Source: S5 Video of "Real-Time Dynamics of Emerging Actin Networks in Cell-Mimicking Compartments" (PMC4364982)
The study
The authors confine purified actin filaments in flow-free, cell-sized microfluidic chambers, add and then withdraw bundling agents (Mg2+ ions, PEG polymers or filamin) by diffusion, and film how the actin organisation responds. No cells are present.

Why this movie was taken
It is the withdrawal step for PEG, a crowding agent that acts on filaments through depletion interactions. Rabbit skeletal muscle actin (3 µM, about 1 in 11 molecules labelled with Atto488) was polymerised into long filaments in a circular chamber 0.5 µm high, then exposed to PEG (5% w/v, M.W. 8000). The solution in the neighbouring channel was then changed to the same actin solution without PEG, so that PEG leaves through a narrow connecting channel. Single greyscale epifluorescence view, filling one chamber; brighter means more labelled actin. Playback is 333x real time; the frame interval is not stated. Scale bar 2 µm.

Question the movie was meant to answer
Does the arrangement of actin in the chamber change as PEG is withdrawn, and if so how, where and in what sequence?

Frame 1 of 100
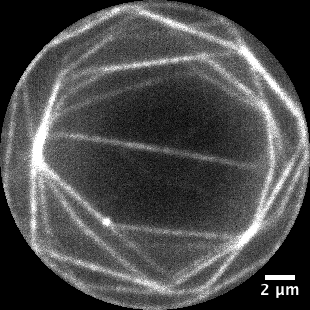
Purified actin filaments are packed by PEG into a network of bundles here, with no crosslinking protein or motor. PEG coils are excluded from a thin shell around each filament; when two filaments lie side by side, those shells overlap, the polymer gains free volume, and its osmotic pressure holds the filaments together. Nothing has to bind the actin, so this attraction should depend on the PEG still present.

The bundled state is well developed at the start. Filaments have gathered into long, mostly straight bundles that span the roughly 20 µm chamber as chords, bending at or near the wall to form nested polygons. Single filaments have a persistence length of about 10 µm in other work, so straight runs joined by sharp bends suggest stiffer bundles forced to fit the confinement. Bundles merge at very bright junctions on opposite sides, where more actin is stacked, while one fainter bundle crosses an actin-poor centre. The haze between the peripheral bundles is probably unbundled filaments or thin bundles, plus out-of-focus light.

The experiment now asks whether losing PEG by diffusion lets thermal motion pull these bundles apart, and whether loosening begins at thin bundles, thick junctions or near the connecting channel, whose position is not evident here.

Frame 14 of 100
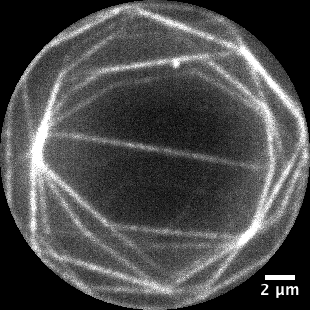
The bundle network holds almost unchanged, so enough PEG probably remains for depletion attraction to outweigh thermal motion; the narrow connecting channel would delay its loss. The thick peripheral bundles, their junctions and the chord across the centre keep their positions, with no clear fraying.

The thin inner bundles do shift. Near the upper left, a faint one changes from a nearly straight run to a bent path, while another becomes clearer beside the lower chord. With fewer filaments, they are probably softer and held by less total contact, but it is too early to call this unbundling.

A compact bright particle, probably an actin aggregate, leaves a bend at the lower left. A single similar particle then appears in the open centre and later beside other bundles, probably the same one diffusing. The bend survives its departure, so the particle was not pinning it. Its release could reflect weakening attraction or simply chance thermal escape.

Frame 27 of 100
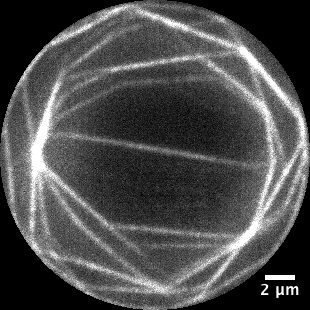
Depletion attraction is still strong enough to pull filaments together, so PEG has probably not yet fallen below the level needed for bundling. At the upper right of the open centre, a thin bundle that ran alongside a thicker one closes most of the gap, and the two now share one broader path toward the right-hand bend. That is zippering: lateral contact grows and the thin bundle's bend moves to where they meet.

Elsewhere, contacts rearrange the other way. The left end of the upper chord now forks, with a faint, straighter arm reaching the neighbouring bundle beside its older curved arm, and a thin strand stands clearer outside the right-hand bundle. These may be early loosening, or filaments exchanging partners with little net loss of bundling.

The thick bundles, bright junctions and central chord hold. The bright particle appears briefly beside several bundles, then is no longer evident, so its contacts are probably weak and reversible.

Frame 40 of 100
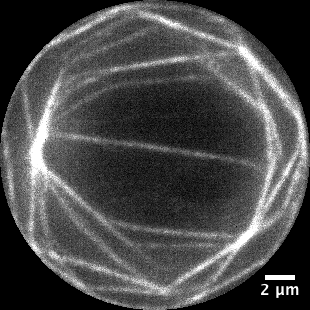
Depletion attraction now seems to be weakening enough for thermal motion to loosen some thinner bundles. The clearest case is the diagonal bundle joining the upper chord to the right-hand bend: it stays compact for most of the interval, then broadens and dims near its upper end late on. Its filaments are probably spreading apart while still roughly aligned; photobleaching would dim it without widening it. The faint bundle at the upper left also blurs into several weak strands, and the inner lower-left bundles become more diffuse.

Exchange continues alongside this. At the lower right, the outer of two arms leaving the bright junction fades as the inner one sharpens, which may be filaments changing partners rather than a net loss of bundling.

The central chord, thick peripheral bundles and bright junctions persist, consistent with larger total contact resisting separation, although their saturated cores could hide early loss. Loosening appears at several separate sites, so no front spreading from the connecting channel is evident.

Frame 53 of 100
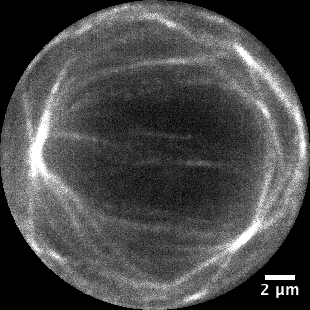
Depletion attraction has probably now fallen below what most bundles need, because the network comes apart quickly after its slow start: signal along the original bundle paths falls to about half by frame 50. The central chord first stops being straight, bowing into a smooth curve around frames 44 to 46 while still one bundle, as expected if it softens before it divides. It splits lengthwise at about frame 49, and by the end a stub remains on the left junction while two separate segments lie in the open centre. It was therefore probably built of staggered, overlapping filaments held only by lateral contact, now free to slide and drift apart.

The lower-left bundles and then the lower chord fan into faint, roughly parallel strands as haze rises between them. Total actin signal in the chamber stays level throughout, so actin is being redistributed rather than bleached or lost. Several polygon sides relax into smooth curves, as expected when softer, thinner bundles or filaments bend along the wall, while short compact pieces survive at the rim. Most released actin stays peripheral, where confinement costs long filaments less bending.

The left and lower-right junctions and the thick upper-right bundle persist, supporting the idea that greater contact delays separation. The rest loosens at scattered sites, without a clear front.

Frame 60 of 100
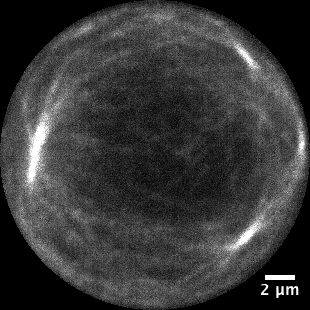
Most of the remaining network disbands over this interval, probably because thermal motion now overcomes what depletion attraction the leftover PEG can supply. The order still broadly follows bundle thickness: the central segments, upper chord and lower polygon sides fade first, while the inner right-hand arc stays compact longer, then broadens and melts into haze in the last few frames. Short bright pieces along the lower and upper wall vanish with it. The thick upper-right bundle thins along its middle, leaving one bright piece near its upper end and another at the right-hand wall.

The left and lower-right junctions lose their arms but keep their cores, ending as short, tapered rods. So they were probably dense stacks of overlapping filaments rather than simple crossings, with neighbours on many sides holding each filament in the core; arms and ends, with fewer contacts, would splay first.

The freed actin forms a diffuse peripheral band, faintly streaked along the wall, around a still actin-poor centre, which suggests long filaments bending with the confinement. Total actin signal, level until now, falls by about a quarter, mostly in the last two or three frames. That is too sudden for steady bleaching; actin leaving the chamber, a dye or optical response to losing PEG, or a focus change could each contribute, so redistribution alone does not describe this step.

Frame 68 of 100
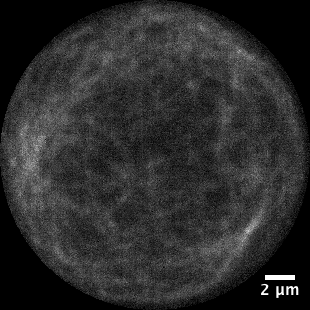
The last dense cores now come apart, so the remaining PEG apparently can no longer hold even filaments with many neighbours. The left core frays from its upper end first, leaving a short compact piece lower down; this thins to a curved strand, then opens into a diffuse patch late in the interval. That end-first loss fits filaments at the tapered ends having fewer neighbours. The upper-right and wall pieces fade to faint traces by about mid-interval. The lower-right core dims earlier than the left one, yet survives as a faint streak with splayed ends after the left core has collapsed, so size alone does not set the order; local packing, residual PEG or chance may matter.

Freed actin no longer stays mainly peripheral: faint, shifting mottling enters the centre, probably fluctuating filaments or small groups exploring space the bundles had left empty. The periphery remains somewhat richer, as expected for long filaments bending along the wall, although the layer touching the wall has begun to dim.

The drop in total signal finishes by about frame 64 and then levels off. Such a step is not how steady bleaching behaves. In the companion formation movie of the same network (S2), signal rises by a similar factor as PEG arrives, before bundles form, so the change probably tracks PEG itself, by a route the image does not reveal.

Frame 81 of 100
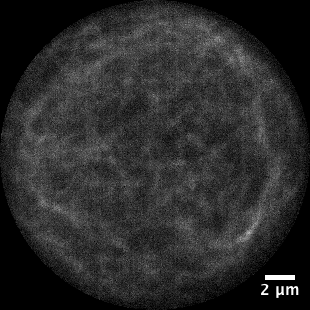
Actin now behaves mostly as a fluctuating solution of long filaments, so thermal motion and confinement, rather than depletion attraction, probably set its arrangement. The left patch, the last trace of that dense junction, separates into a few curved strands, one reaching inward. Rim strands there then keep changing shape and position, and by the end the patch has given way to separate faint arcs above and below. These short-lived streaks could be weak residual bundling or filaments briefly overlapping within the 0.5 µm depth; the image cannot separate the two.

The lower-right remnant is the exception. It forks, thins to a nearly straight streak, then bends and ends as the brighter tip of a long arc following the wall. Such bending suggests that few, loosely coupled filaments remain, though neighbouring filaments may have joined or replaced the original ones.

Fine, shifting mottling now occupies the centre throughout. Actin is only modestly richer in a ring about 2 µm inside the wall, and the outermost micrometre is now poorer than the centre, although bundles and haze filled it at the start. With PEG gone, long filaments probably lose both the depletion force that presses them against a surface and the freedom to turn beside it, so they withdraw from the wall; dimmer imaging at the chamber edge could exaggerate this. No stable network re-forms.

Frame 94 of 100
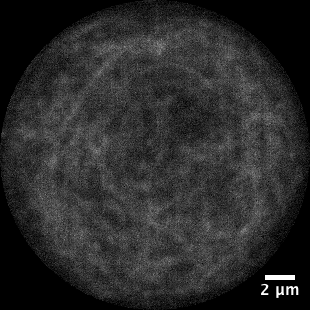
The last persistent trace of the bundle network disperses, leaving actin as a fluctuating solution with little lasting attraction between filaments. The lower-right arc stays distinct over roughly the first third of the interval, even sharpening briefly, then broadens and fades, with a short streak reappearing at the same place now and then. By late in the interval it stands out no more than passing streaks elsewhere. Its brief sharpening suggests filaments along the wall were still drifting together and apart, rather than a fixed core simply eroding.

Elsewhere, faint arcs come and go at new sites: one crosses the upper chamber late on, then a straighter one appears at the upper left by the end. None persists or thickens, so these are probably filaments aligning or overlapping by chance, although weak attraction from residual PEG cannot be excluded. Many follow the wall's curvature, as expected for filaments of length comparable to the chamber.

Mottling keeps reshuffling across the centre, so the freed filaments remain mobile. Actin density is now nearly even from the centre out to about 2 µm from the wall and falls off beyond that, so the peripheral excess of the bundled state has gone. Depletion bundling thus appears largely reversible here.

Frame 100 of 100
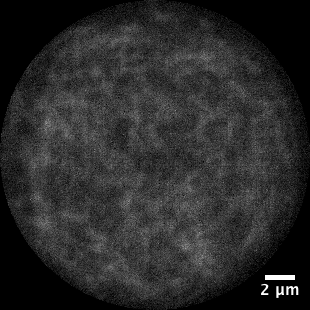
The actin remains a fluctuating filament solution, with thermal motion remaking its texture from frame to frame and no network re-forming. The straight upper-left arc breaks up almost at once, as expected for a chance alignment rather than a bundle held together.

Along the right-hand side, a long arc sharpens early, fades, returns by mid-interval and ends as a faint streak at the lower right. It stands out no more than passing streaks elsewhere, so chance alignment of filaments bending with the wall is enough to explain it; a little residual PEG favouring brief contacts, lengthwise drift or changes in depth could also contribute. Adhesion to the wall fits less well, because the arc lies inside an actin-poor layer next to the wall.

Mottling still reshuffles through the centre, and actin density is nearly even except for that depleted wall layer, about 1 to 2 µm wide. Over the whole movie, PEG withdrawal thus gives a delayed, then rapid and largely complete unbundling, broadly from thin bundles to dense junctions, without a clear front from the connecting channel. Persistent, mobile filamentous texture argues against wholesale depolymerisation, though filament lengths cannot be measured here.

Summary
PEG holds purified actin filaments side by side by depletion: overlap of their excluded shells frees volume for the polymer, so no protein link is needed. Removing PEG should weaken this attraction until thermal motion wins. Times are frame numbers because the interval is not stated.

From frames 1 to 27 the polygonal bundle network largely held, while thin bundles shifted, forked and in one case zippered together. By frame 40 some thin bundles were loosening. Between frames 40 and 53 the central chord bowed, then split lengthwise (about frame 49), and other bundles fanned into strands at constant total signal. By frame 60 most of the network had become a peripheral haze, leaving short, tapered dense remnants. The left core collapsed between frames 66 and 68; a lower-right remnant lingered as the bright tip of an arc until about frames 85 to 90. Total signal fell by about 35% between frames 57 and 64, then stayed level.

From then to frame 100, shifting mottling filled the chamber nearly evenly, except for a depleted layer next to the wall. The actin probably ended as mobile long filaments, shaped by thermal motion and confinement, although single filaments were not resolved.

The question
Yes: actin changes from a bundle network to a nearly uniform, fluctuating solution as PEG is withdrawn. The movie answers "whether" clearly and "how, where and in what sequence" partly. After a delay (frames 1–27), thin bundles loosen (frame 40), chords and polygon sides split or fan (frame 53), and dense junctions last longest (frames 60–68, with one remnant later). Actin first gathers as a peripheral haze, then enters the centre (frames 60–80) and leaves the wall. Loosening appears at scattered sites, without a visible front from the connecting channel.

PEG itself is not imaged, so its threshold is unknown. In other work even 0.1% of a 6 kDa PEG gave weak bundling (PMC10475093), under other conditions, so much of the 5% may have to leave first, which would fit the delay. The companion formation movie (S2) of the same network serves as a partial control: with PEG supplied, the bundles sharpen and stay for its last 40 frames. This supports PEG loss as the cause, though no parallel chamber was kept in PEG.

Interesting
1. A thin bundle zippered onto a thicker one during withdrawal (by frame 27). Bundles may keep exchanging partners while attraction is still sufficient, so early rearrangement need not mean disassembly; a thin bundle also shifts late in S2, with PEG present. I am fairly sure of the merger, less of its cause. Two-colour filaments at constant PEG and during withdrawal would test exchange.

2. Dense junction cores outlast their arms, and the left core frays from one end (frames 60–68). In S2 the same two junctions, left and lower right, condense before the polygon forms: first to assemble, nearly last to go. More neighbours per filament, or a favoured site in this chamber, could explain both. Confidence is moderate for the order, low for the cause. Repeated cycles in one chamber with unsaturated intensity and measured PEG would separate site from packing.

3. Losing PEG dims the chamber in one step and empties the wall layer, while S2 shows the reverse as PEG arrives. Filaments may be pressed to the wall by depletion and withdraw without it; PEG may also alter dye brightness, optics or the amount of actin in the chamber. I am confident that the step is not steady bleaching, unsure of its cause. An inert dye in the same chamber and focus stacks, with and without PEG, would distinguish these. The final actin is also more even than before PEG in S2, where the centre was actin-poor, so unbundling may not restore the exact starting layout; filament shortening is one guess, testable with sparse labelled filaments.

